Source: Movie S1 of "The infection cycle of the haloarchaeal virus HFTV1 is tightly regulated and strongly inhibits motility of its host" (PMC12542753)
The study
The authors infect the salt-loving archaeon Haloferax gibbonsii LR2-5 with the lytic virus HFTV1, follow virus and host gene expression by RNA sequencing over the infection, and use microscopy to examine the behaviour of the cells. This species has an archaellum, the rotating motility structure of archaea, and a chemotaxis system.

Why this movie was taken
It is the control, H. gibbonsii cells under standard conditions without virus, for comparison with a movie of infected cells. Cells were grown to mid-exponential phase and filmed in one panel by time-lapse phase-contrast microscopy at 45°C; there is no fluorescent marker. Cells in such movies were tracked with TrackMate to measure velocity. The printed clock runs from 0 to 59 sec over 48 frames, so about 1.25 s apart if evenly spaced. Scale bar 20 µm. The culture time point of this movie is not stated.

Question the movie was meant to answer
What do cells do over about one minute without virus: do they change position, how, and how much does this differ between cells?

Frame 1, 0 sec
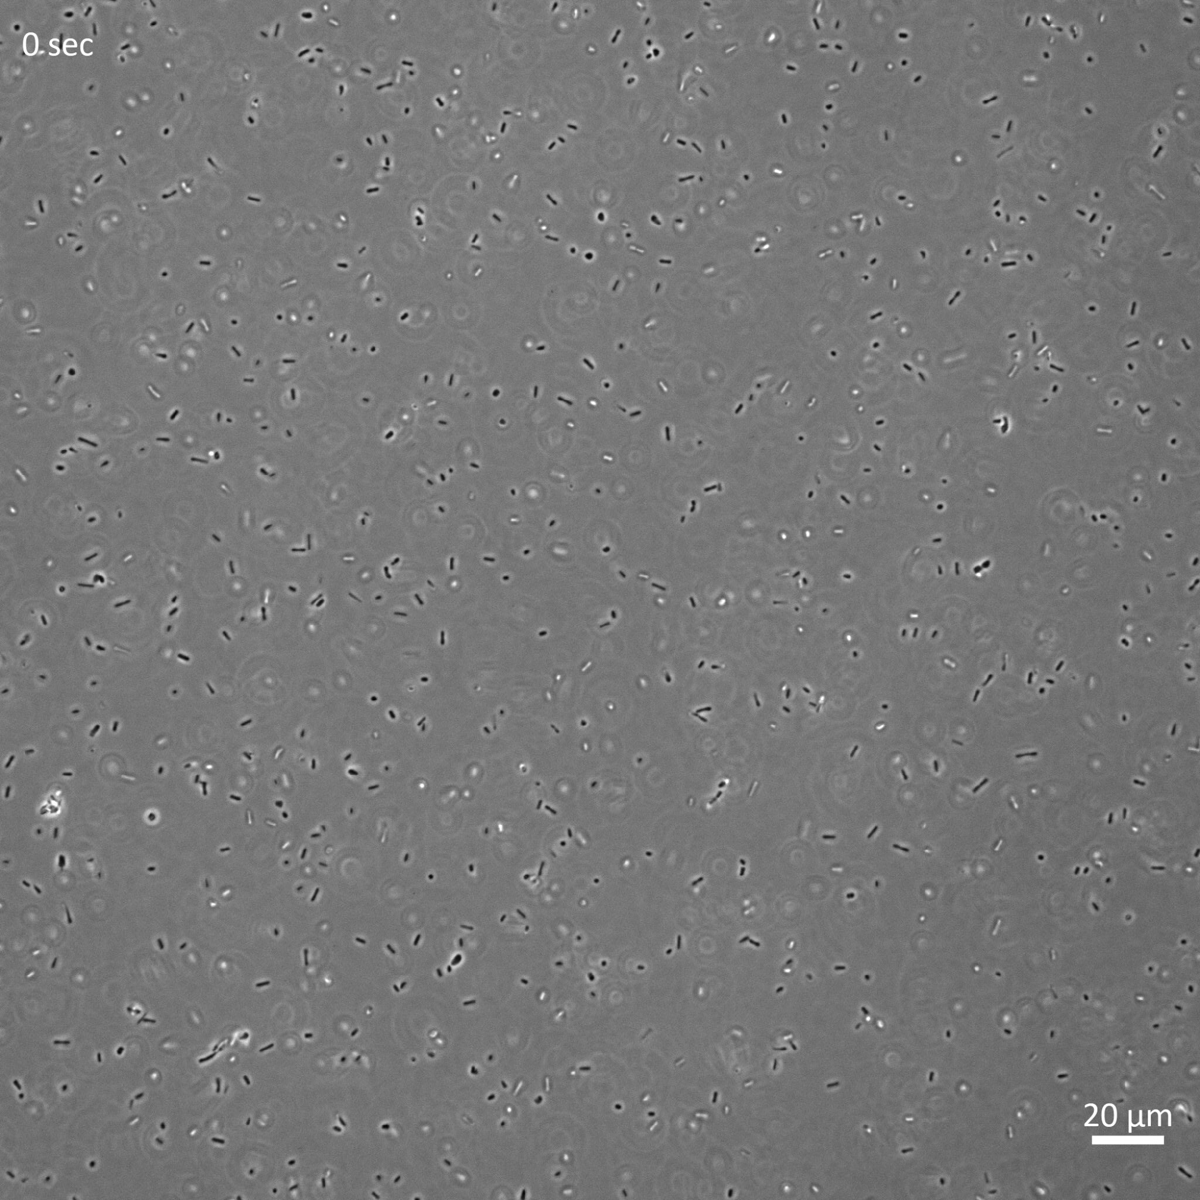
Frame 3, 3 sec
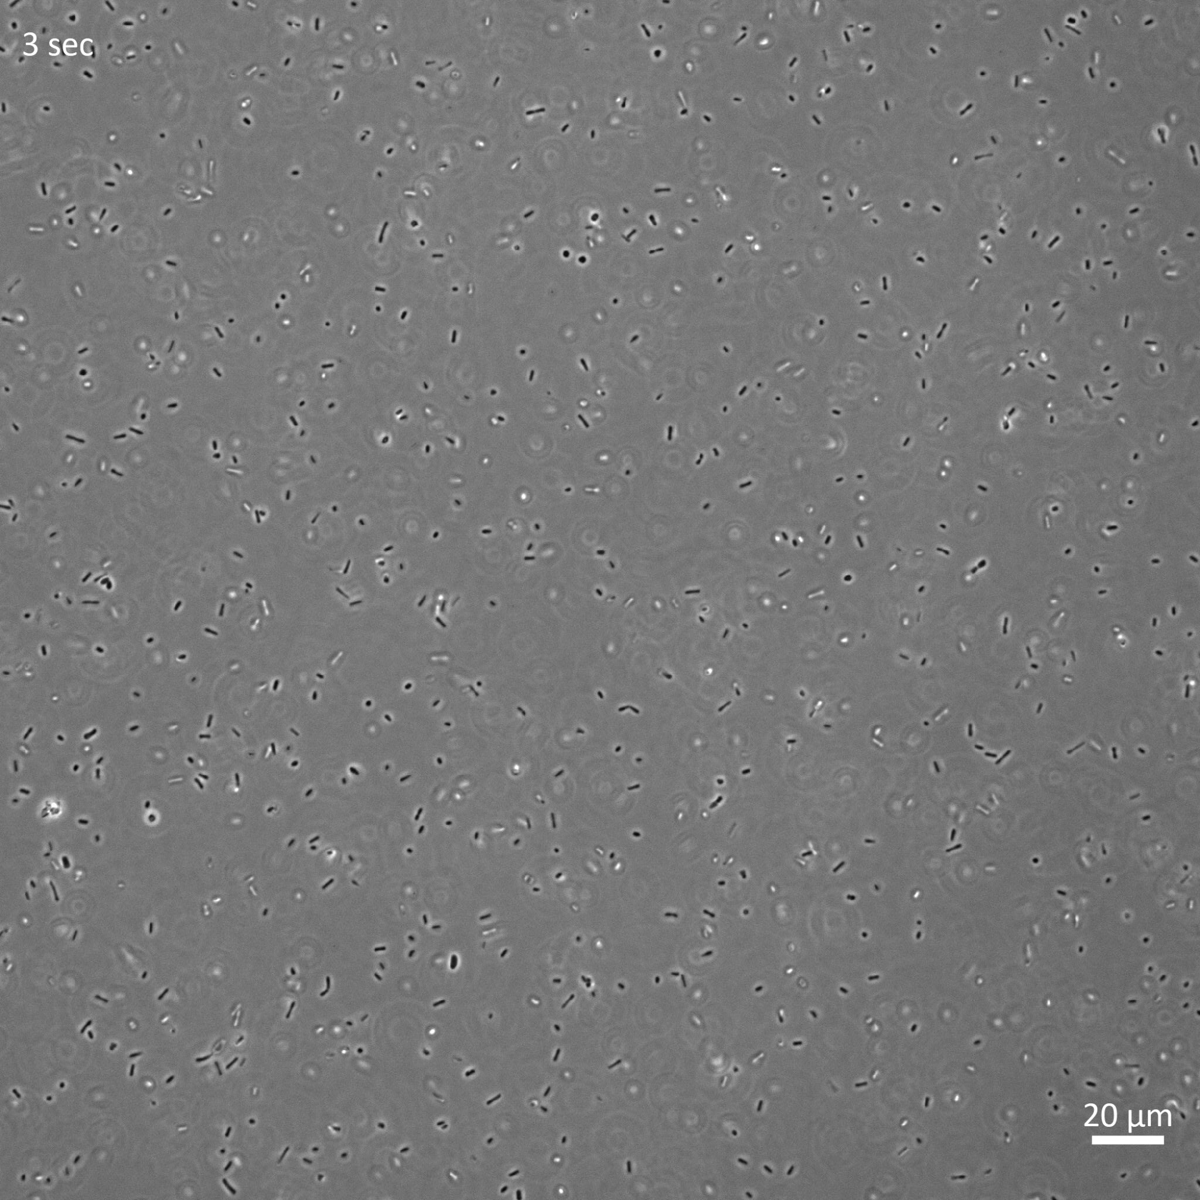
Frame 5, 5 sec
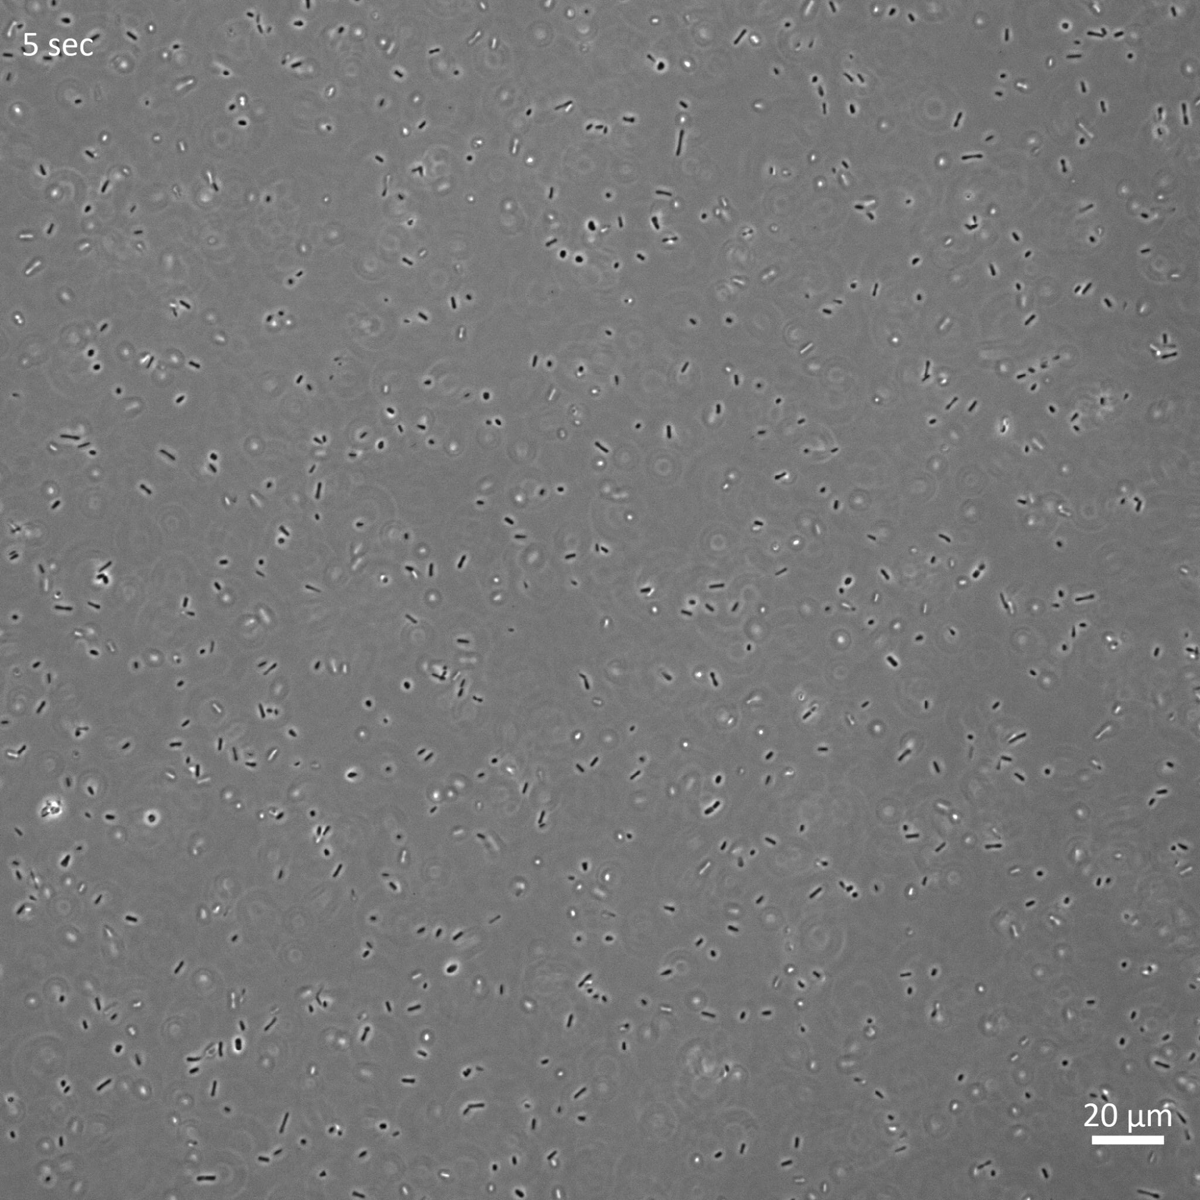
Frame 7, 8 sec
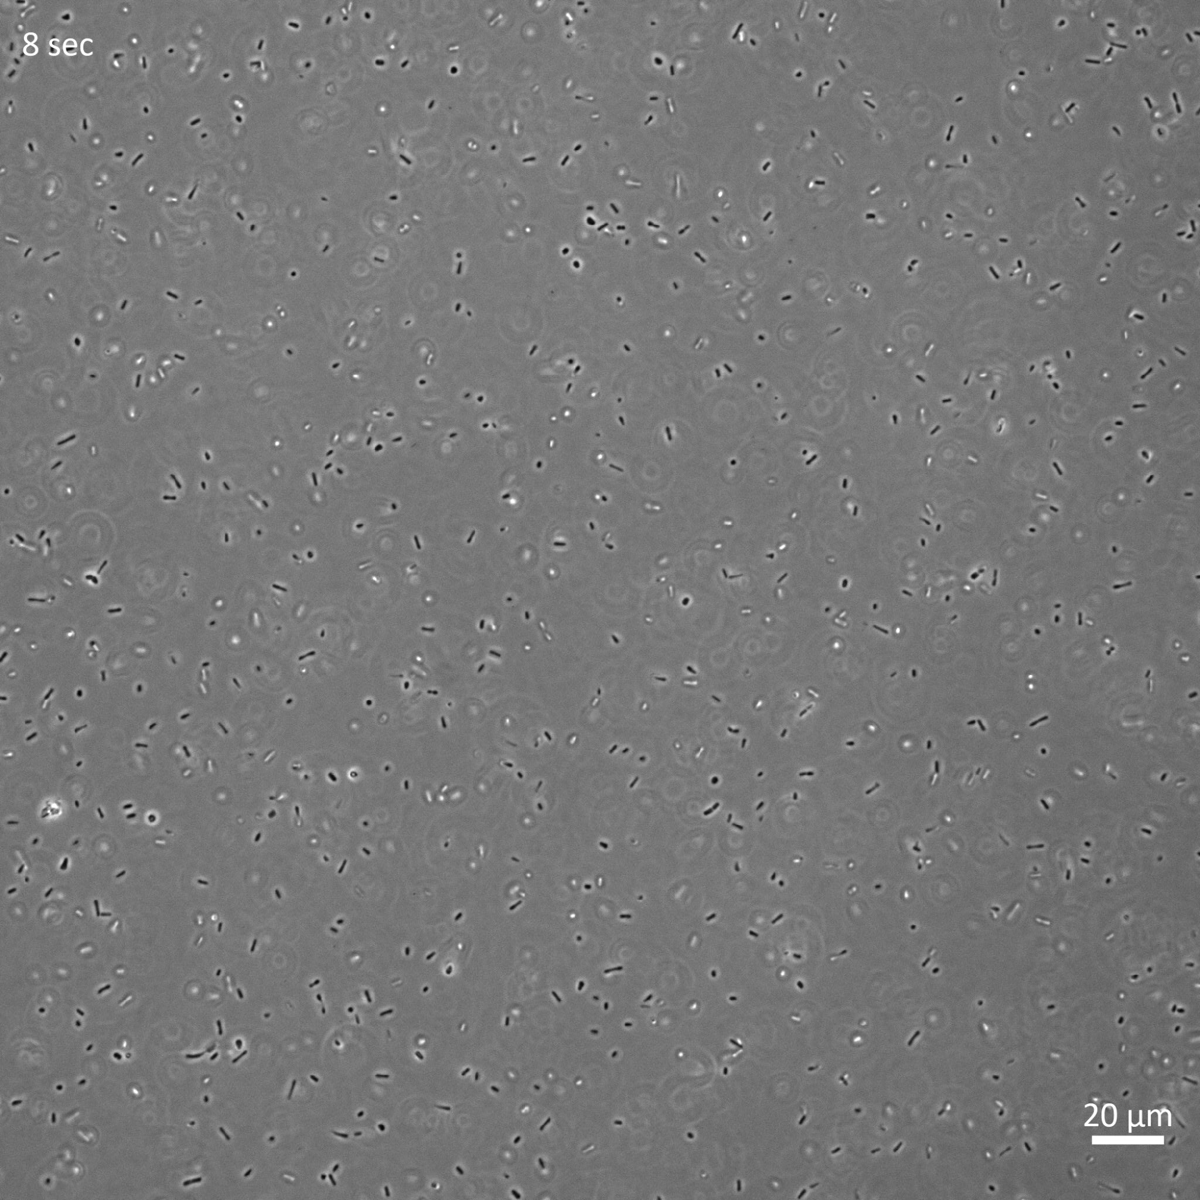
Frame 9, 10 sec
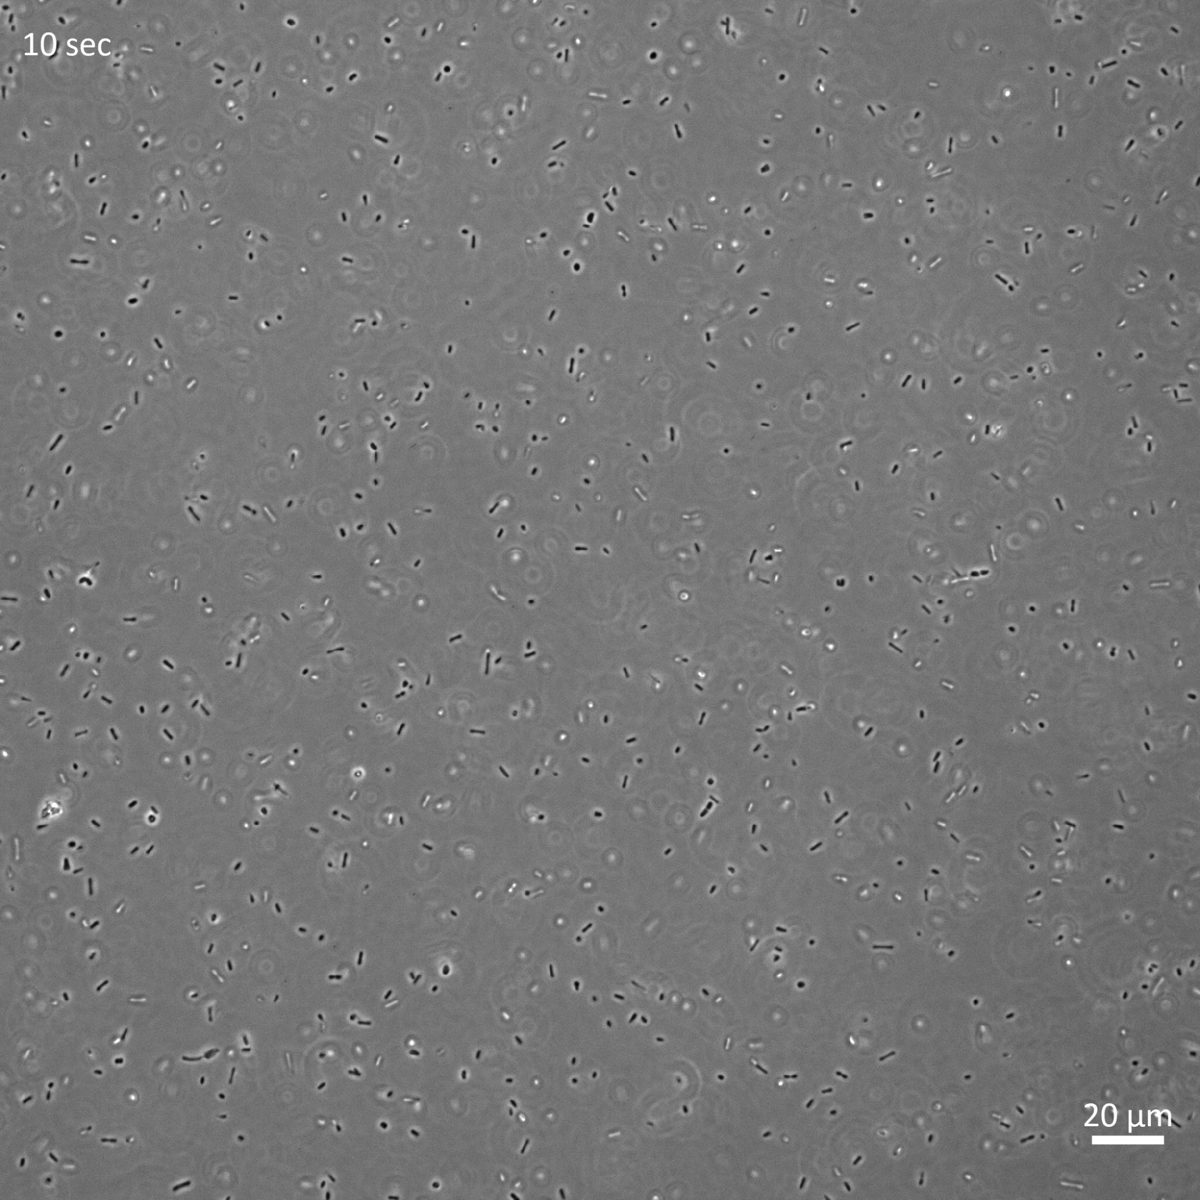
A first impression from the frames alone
Uninfected swimmers slow together within one minute, while the swimming fraction stays near half. The movie's tracks show the median straight run falling from about 2.8 µm/s in the first 10 s to about 1.9 µm/s by 30 s and 1.8 µm/s at the end. Runs above 4 µm/s become scarce by 22 s, and about half of followed cells still swim. The printed clock advances nearly evenly, so changed frame spacing cannot explain the fall. Speed did not return with the refocus at 46-47 s, so focus alone is unlikely. Inference: the cause acts on motor output rather than on the decision to swim, for example cooling, falling oxygen or energy, or a response to illumination. Loss of a faster swimming mode is another option. Focus starting to drift at about 15 s would fit a thermal change. An unsteady control matters because an infection effect on velocity could be confused with time after mounting.

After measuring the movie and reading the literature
Archaea's typical swimming speed halves within a minute
In the one available movie of uninfected salt-loving archaea, the typical speed of the swimmers in view falls smoothly from about 3.7 to about 1.8 micrometres per second within a minute, but the movie cannot show why, nor firmly that each individual cell slows.

What is not known comes first. This is one uninfected movie with no replicate, and no temperature, oxygen or light record, so the cause is untested. Nor is it settled that each cell slows. Among tracks of four or more points in the first 20 frames, 214 of 411 slow (slope -0.59±0.54% per frame); among longer tracks, 90 of 166 (-1.10±0.64). Simulations of true slowing give -0.8 to -1.7, and of replacement by slower cells -0.2 to +0.7. The data lean to slowing without excluding replacement.

What is seen is a clear population change. Without tracking, I measured steps from the excess of displacement pairs over chance, with about 360-600 in-focus rods per frame. The modal speed falls from 3.65 µm/s (3.51-3.79) to 2.69 by frames 11-16, and to 1.6-1.8 at the end. An exponential with a 17±3 s constant describes it much better than a line, though not perfectly. Two-frame steps agree, and the cloud is isotropic, so neither reversals nor flow explain it.

Focus does not explain the main fall. It drifts from about frame 15 and is restored at frame 38, whereas most of the slowing comes before the drift and is not undone. It may contribute: out-of-focus cells look slower at the start, and measured half-displacement drops from 1.84 to 1.48 µm/s across the refocus.

Up to the refocus, the in-focus distribution shrinks by one factor, fitting better than a mix of fast and slow cells in 8 of 8 windows. This speaks against loss of a fast gait. Against a pure common factor, the fit worsens after the refocus, and out-of-focus cells do not separate the two models early on. About 75-91% of re-found cells move, not half, although this is soft late on.

My preferred explanation is a settling dish: 1 mL of culture in a heated chamber, with temperature or oxygen still changing. That is inference. Replacement of cells, focus and an active response remain possible.

The paper does not report the slowing. Fig 8, the only swimming plot, shows 15 s averages; Figs 1 and 7 hold no speed data, nor do the supplement passages found describe it. Infected Movie S2 has too few swimmers to test it. The nearest haloarchaeal study found constant speeds within tracks; speed changes with energy supply or temperature are known in bacteria. The value here is a caution about when in a recording speeds are measured.

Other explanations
1. Turnover: faster cells leave the focal plane and slower ones replace them (about 17%). For: within-track slope with most tracks (-0.59±0.54, n=411) is about 1 sigma from zero and the between-track slope is -2.17. Against: 5+ point tracks lean to true slowing; dark count after refocus matches the start.
2. Focus or height (about 10%). For: bright, out-of-focus cells start slower (2.8 µm/s) and fall less (to about 1.9); half-displacement drops across the refocus from 1.84 to 1.48 µm/s; the shrink fit worsens there. Against: 3.65 to 2.69 occurs by f16, almost all before the count and contrast fall; a fixed round cell correlates 0.81-0.87 with its f41 image at f1-13 and 0.82-0.88 at f43-46, though 0.70 at f40.
3. Active response of motor output, to light or chemistry (about 6%). Same curve; untested.
4. Loss of a fast gait (under 4%). For: H. volcanii has 2.2 and 4.2 µm/s modes. Against: mixture fits worse in 8 of 8 dark windows, though nearly tied in early bright cells.
5. Artefact of gate, spacing or flow (under 3%). Against: no linking used, even labels, lag 1 and 2 agree, isotropic cloud. Pixels alone cannot prove the printed clock true.
6. More reversals (under 3%). Against: two-frame step is about twice the one-frame step early and late.

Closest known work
Nearest opened in the same kind of cell: PMC7478972 (opened), haloarchaea including a Haloferax strain at 1.9-2.2 µm/s, speed constant within tracks over long durations. Difference: no decay there; here the population mode halves. Nearest opened for the kind of effect: PMC6092124 (opened), photokinetic E. coli speed relaxes over multiple timescales after an energy (light) change; different organism and a controlled cause. PMC9069135 (opened): B. subtilis speed rises with temperature to about 40 °C. PMC7921747 (opened): same strain, 6.5 µm/s average at 42 °C from 15 s movies, no time course in the passages read. PMC6509185 (opened): H. volcanii 2.2 and 4.2 µm/s modes. PMC12423643 (opened): slow haloarchaea near surfaces. PMC6534597 (abstract only): constant archaellar torque. Left as new: only the measured minute-scale fall in one H. gibbonsii movie, cause unknown. Ten title/abstract searches cannot show absence.

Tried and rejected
Movie S2 as repeat: no usable swimmers. Assignment linking: forward and reversed runs disagreed, replaced by time-symmetric chains checked on simulations. More and shorter tracks to decide individual slowing: still inconclusive. Two-speed mixture: rejected for dark cells, not for early bright cells. Bulk flow: rejected. Late quadrant fits: 2 of 4 unusable. Swimming fraction from bright cells at lag 2: unstable. A 73 px scale in a check was corrected to 70.5 px.

